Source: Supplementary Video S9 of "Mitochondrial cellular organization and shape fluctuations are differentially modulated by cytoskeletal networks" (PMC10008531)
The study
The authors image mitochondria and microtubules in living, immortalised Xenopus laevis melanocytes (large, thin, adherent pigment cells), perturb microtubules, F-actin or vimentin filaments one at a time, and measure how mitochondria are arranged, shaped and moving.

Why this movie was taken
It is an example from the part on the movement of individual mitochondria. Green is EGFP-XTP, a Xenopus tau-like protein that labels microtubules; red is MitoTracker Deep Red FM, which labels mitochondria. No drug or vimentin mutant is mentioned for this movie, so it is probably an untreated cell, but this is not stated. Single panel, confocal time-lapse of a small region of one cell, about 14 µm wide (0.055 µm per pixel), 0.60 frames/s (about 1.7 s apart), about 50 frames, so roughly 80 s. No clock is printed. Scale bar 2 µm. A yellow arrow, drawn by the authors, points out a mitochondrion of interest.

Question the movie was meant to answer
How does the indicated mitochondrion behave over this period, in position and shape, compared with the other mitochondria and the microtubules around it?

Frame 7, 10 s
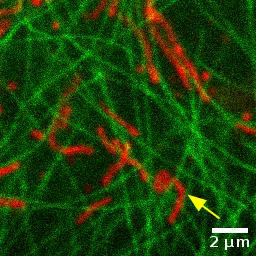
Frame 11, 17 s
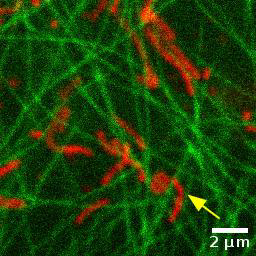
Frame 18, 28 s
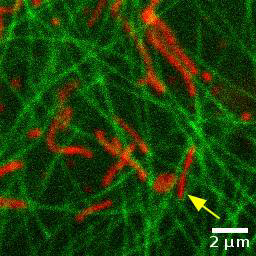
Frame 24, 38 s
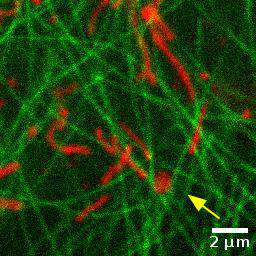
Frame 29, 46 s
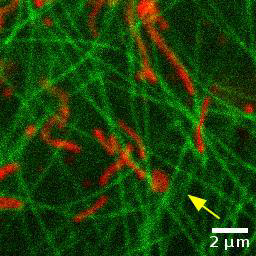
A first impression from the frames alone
A mitochondrion turns a mid-body bend into a new leading tip, leaving its original end as a shrinking side arm. Seen: the curved rod at 20 s becomes an angular, branch-like shape at 23 s. By 25-28 s the former corner leads and the old end is a short bridge to the round neighbour. Inference: force acted partway along the organelle, so a motor cluster or a newly captured microtubule may set a new polarity while the old tip is tethered. Mitochondria are usually drawn as led by an end. A filament hooking the bend from the side is a real alternative. The preceding sustained bow (10-20 s) may be the same pull building up.

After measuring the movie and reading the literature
Mitochondrion starts its run from a bend
In one event, a rod-shaped mitochondrion lying against a round neighbour grew a new front from a bend about two-thirds along its body while its old end shrank as a side arm, and it then slid away without losing a piece.

This is one event in one cell. The arrowed mitochondrion is a bowed rod whose upper end rests against a round mitochondrion. For 20 s it hardly moves. At 22 s the bow sharpens into a corner about 1.9 um from the tail, two-thirds along the body. At 23 s it is T-shaped: a short nub points past the corner while a full-brightness arm still reaches the neighbour. At 25 s the nub is a 0.7 um leading segment and the arm a faint bridge. By 27 s the arm is gone and the rod slides off, its tip slowing from 0.43 to 0.13 um/s. The first reader's observation holds, except that the bridge at 28 s is mostly a bulge of the neighbour.

Had the old end been left behind, the rod should have lost about 30% of its signal. It changed by 2% in one measure and about 5% in another, and the neighbour gained none. Had the old tip swung over, a bright arm and a nub should not coexist beside a still-round neighbour. My preferred reading is a tube pulled from the side at the bend, with the old end drawn back in. A folded hairpin that later straightened is the main rival: the new tip is not double-bright, but ends look dim anyway, so that test is weak.

Several results weaken the mechanism. The rod is stretched to 3.2 um at 32-33 s, so length cannot prove flow of material. The neighbour's stretch is only just above its earlier range and its shift is within its earlier wander, so the tether is an inference. Microtubules ran near the later path, but a direct profile did not single out a track. No motor is labelled, and a filament hooking the bend is possible. The idea that the earlier bow was the pull building up is not supported; it was there from the start.

No repeat was seen in 0 of 5 other movies, sampled by eye; the other arrowed run, in S10, starts end first. So nothing here shows that mitochondria do this regularly.

The paper cites the movie only as processive transport, and its mobility figure does not show this event. The nearest paper opened reports tubules pulled from the tip or side of mitochondria by kinesin and then retracted; another shows pulled tubules breaking or being retrieved. What remains new is a single rod that appears to exchange its front this way and leave whole.

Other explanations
(1) Hairpin pulled from the bend, old end then freed and straightened between frames 16 and 17. For: front nearly doubles in one interval; final rod is full length. Against: tip not double brightness in frame 16, a weak test. About 27%. (2) Leading tip is the original upper end that swung over; the arm is a tongue of the neighbour. For: the neighbour does bulge at 16-19. Against: tube-bright arm and nub together at frame 15 with the neighbour still round (1.15). About 13%. (3) Arm cut off and joined to the neighbour. Against: about 30% signal transfer expected, none seen. About 3%. (4) Artefact, averaging or overlap with a third mitochondrion: about 5%; the sequence is coherent over frames 14-17. Separate question of force source: a filament or moving microtubule hooking the bend is not excluded and fits the main geometry; the directed slide near microtubules favours motors, by inference.

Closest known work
Nearest: PMC7478960 (passages opened), KIF5B-driven dynamic tubulation: thin tubules rapidly extended from the tip OR side of mitochondria and retracted. Same: new tube from the side along microtubules. Differs: here the whole rod follows and the original end is taken in. PMC10998583 (passages opened): pulled tubules break or retrieve; same tension and retrieval, no whole-rod run. PMC6013701 (passages opened): processive rods in XTP-EGFP cells, leading and rear tips tracked; no bend start in passages read. PMC3359327 (abstract only): paired fusion/fission. Wang 2015, the original tubulation paper, seen only as a citation. Left as new: one example of a rod exchanging its front this way.

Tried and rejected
Fission of the arm onto the neighbour: rejected by signal. Pre-existing branch before frame 14: none seen. Bow at 10-20 s as a pull building up: not supported; bow and contact are there from frames 1-5 and length is flat at 2.5 um in frames 9-13. Single track by green profile: came out against, the strip under the later path is dimmer (74) than strips 6 px aside (90-96), possibly because mitochondria exclude or the path was misplaced. Neighbour displacement as proof of a tether: dropped, within its earlier wander. Not run: blinded count of run starts over all movies, motor imaging.

